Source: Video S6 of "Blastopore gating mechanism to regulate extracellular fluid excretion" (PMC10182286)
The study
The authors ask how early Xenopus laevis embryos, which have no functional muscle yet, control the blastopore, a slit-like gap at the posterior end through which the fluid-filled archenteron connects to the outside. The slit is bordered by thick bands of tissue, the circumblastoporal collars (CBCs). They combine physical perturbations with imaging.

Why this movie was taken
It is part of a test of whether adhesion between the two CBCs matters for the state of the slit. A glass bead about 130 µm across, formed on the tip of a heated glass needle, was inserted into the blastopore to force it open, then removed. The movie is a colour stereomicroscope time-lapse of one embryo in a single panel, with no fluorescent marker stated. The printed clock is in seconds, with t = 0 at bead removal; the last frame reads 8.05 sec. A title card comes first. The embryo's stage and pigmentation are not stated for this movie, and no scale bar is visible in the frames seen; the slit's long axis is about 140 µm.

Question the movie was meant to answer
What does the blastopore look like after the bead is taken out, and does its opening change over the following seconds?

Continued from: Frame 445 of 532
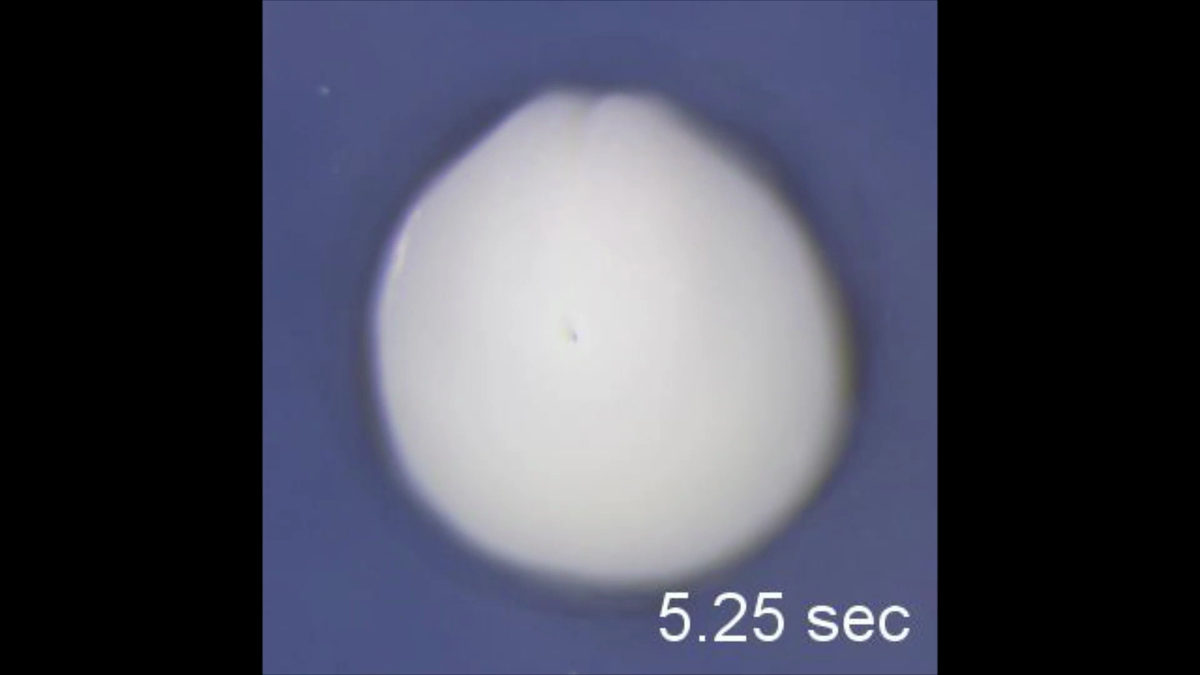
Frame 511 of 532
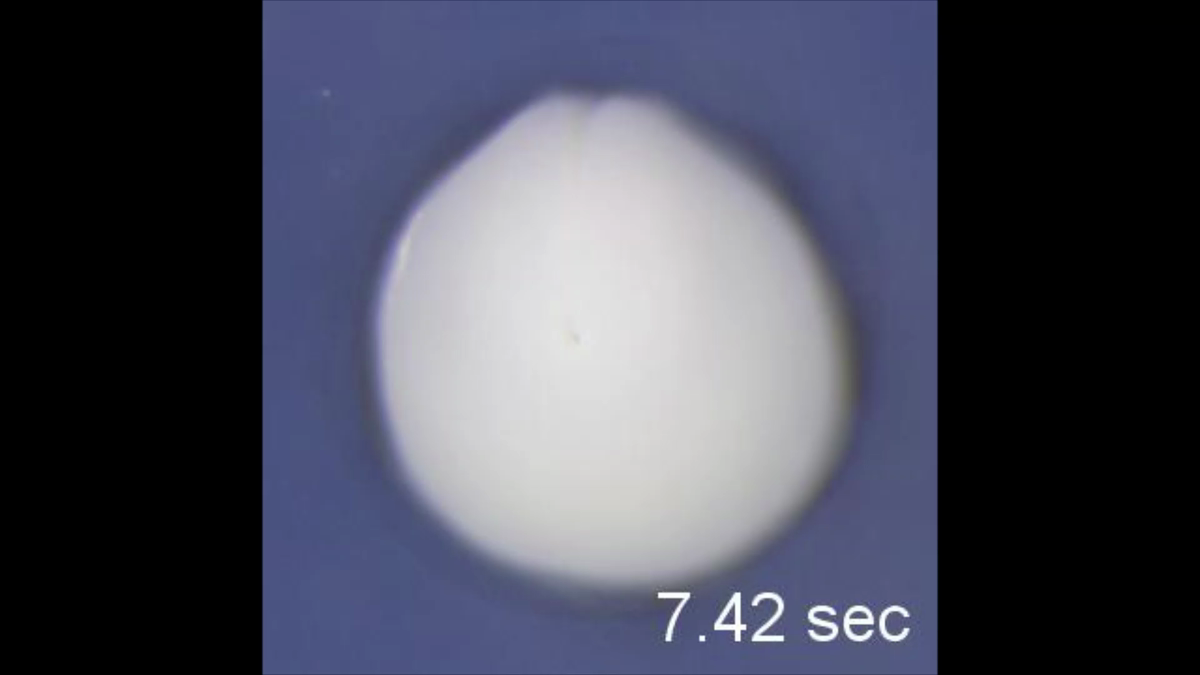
The collars have now closed the blastopore almost as far as this view can resolve: over 2.2 s the last dark speck fades steadily to a faint, short mark, while the embryo's outline and ridges hold still. The rims have probably met, or the dimple between them has become shallower. Video compression could erase so weak a mark, so a hairline channel to the archenteron remains possible.

Recovery is not quite complete. The mark is now about as long as the resting slit but still two to four times stronger than before insertion, and the embryo stays slightly rolled, which could itself alter the shading. A little slow deformation, or a shallow dimple, may therefore remain.

Closure has slowed throughout this tail, with no delayed surge. That argues against a new contraction triggered by stretching: in Xenopus embryo epithelia exposed to cell lysate, contraction begins only after 10–20 s (PMC12516192), whereas bead entry and recovery together take only about 10 s here. Stress or tension already present at release fits better. Adhesion between the long sides is unlikely to have started this closure, though it may have zipped the ends or may now help seal the slit, which this movie does not test.

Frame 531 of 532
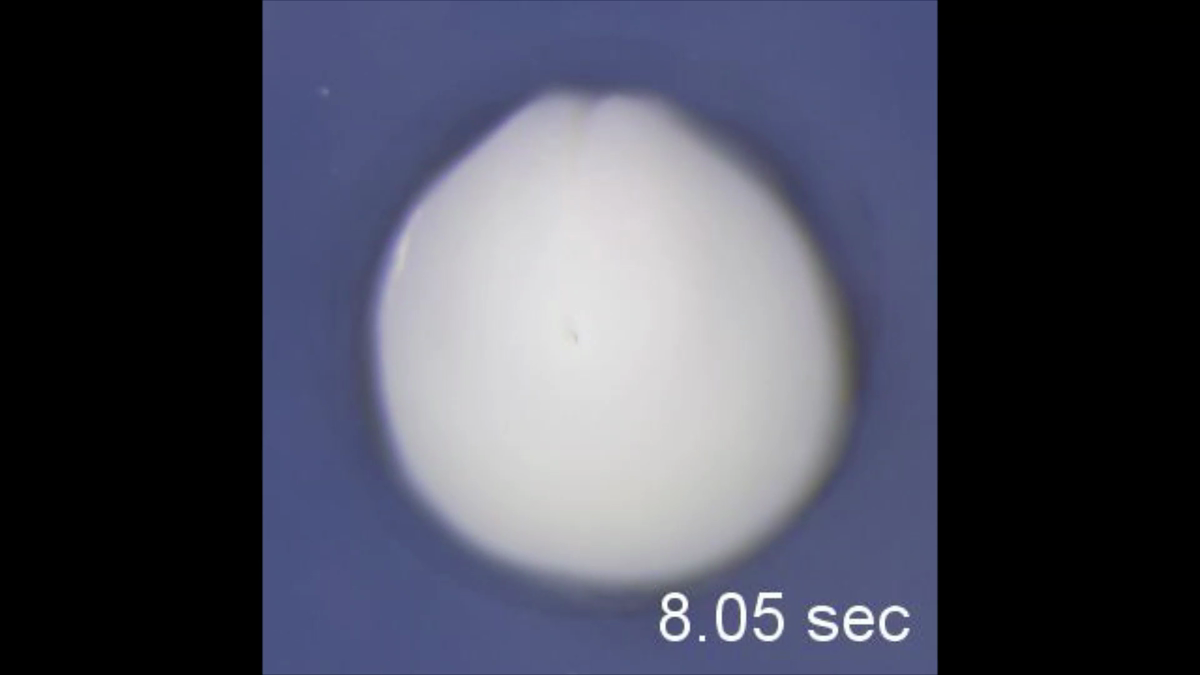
The collars hold the blastopore almost closed to the end of the record: over these last 0.63 s the faint, short mark persists in place with no clear further change, and the embryo's outline and neural-fold-like ridges stay put. Small differences in the mark are no larger than compression noise. Most of the closing stress has probably relaxed, and the slit does not spring open again. A shallow dimple or a hairline channel could still lie beneath the mark, which remains stronger than the resting slit was before insertion.

Over about 8 s, then, the collars recovered without muscle or the bead's support, in a fast recoil with a long, slowing tail. This fits viscoelastic tissue already under elastic stress or actomyosin tension. Contacts at the slit's ends could have zipped the rims together, but the prompt recoil across an open gap makes that an unlikely main driver. Whether adhesion seals the slit, or archenteron fluid loss eased closure, remains untested here.

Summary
The blastopore is a slit-like outlet of the archenteron, bordered by two thick collars and without functional muscle. Before insertion (frame 91) it is a faint mark near the centre of the facing surface, essentially closed; paired ridges at the margin are probably neural folds, as in the stage 18 embryo of the study's force-measurement movie. The bead comes to lie over the slit by about frame 215, probably enters near frames 227–231, and stays seated until about frame 279, roughly 1.6 s if frame timing is uniform. While it was in place, dragging it pulled the ridges along, so bead and tissue were coupled. Refraction by the clear bead hid the slit's true width.

At withdrawal (frame 285, 0.00 s) the gap that stayed with the embryo was about 70–80 µm by 35 µm, already much narrower than the 130 µm bead. Its dark area more than halved by about 0.7 s, seemed to pause to 0.91 s while the image was optically distorted, and was little more than a speck by 3.08 s. It then faded to a faint mark by about 7.4 s, which persisted to 8.05 s. Fast recoil with a slowing tail suggests viscoelastic tissue under stored elastic stress, existing actomyosin tension, or both.

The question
Just after bead removal the blastopore is a small open gap, and it narrows progressively over about 8 s until it is nearly closed; it neither stays open nor reopens. The movie answers this clearly for this one embryo (frames 285, 307, 379 and 531). It does not show complete sealing: the final mark is still two to four times stronger than the resting one, and a dimple or hairline channel could lie beneath it.

On adhesion the answer is partial. Prompt recoil across an open gap makes collar-to-collar adhesion an unlikely main driver, but zippering from the slit's ends could contribute, and adhesion could still help seal or hold the slit. Loss of archenteron fluid could also have eased closure. In the same study's foil movie, an embryo with foil in its slit kept most of its dyed fluid until close to the time the control emptied, which also argues against adhesion as the only closure.

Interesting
1. Closure slows without a delayed surge. Collar stress may already be present at release and dissipate viscously. Bead entry and recovery together last only about 10 s, whereas contraction of Xenopus epithelia exposed to cell lysate begins after 10–20 s (PMC12516192). I am moderately sure of the slowing, less of its cause. In the study's ROCK-inhibitor movie, the injected embryo leaked fluid within about 10 min and the mock did not, so actomyosin probably matters for holding the slit; repeating the bead test after acute ROCK or myosin inhibition could separate contractile tension from passive elasticity.

2. A faint trace runs from the remaining speck toward the neural-fold-like ridges, clearest from about 3 s. The rims may meet first at that, probably dorsal, end and close unevenly. Confidence is low, since shading could mimic it. Membrane-labelled confocal imaging, with and without cadherin blocking, could test for zippering.

3. The embryo's projected area differs by about 1% between frames 91 and 531, although the outlet was forced open; the transient distortions were probably optical. The ridges and slit both end some 50–70 µm to one side of where they began, so the embryo stays slightly rolled. Archenteron pressure may be low, little fluid may have escaped, or the body wall may hold its shape unaided. Confidence is low, because one view cannot measure volume. Dye in the archenteron, with volume imaging or pressure measurement, would test this.

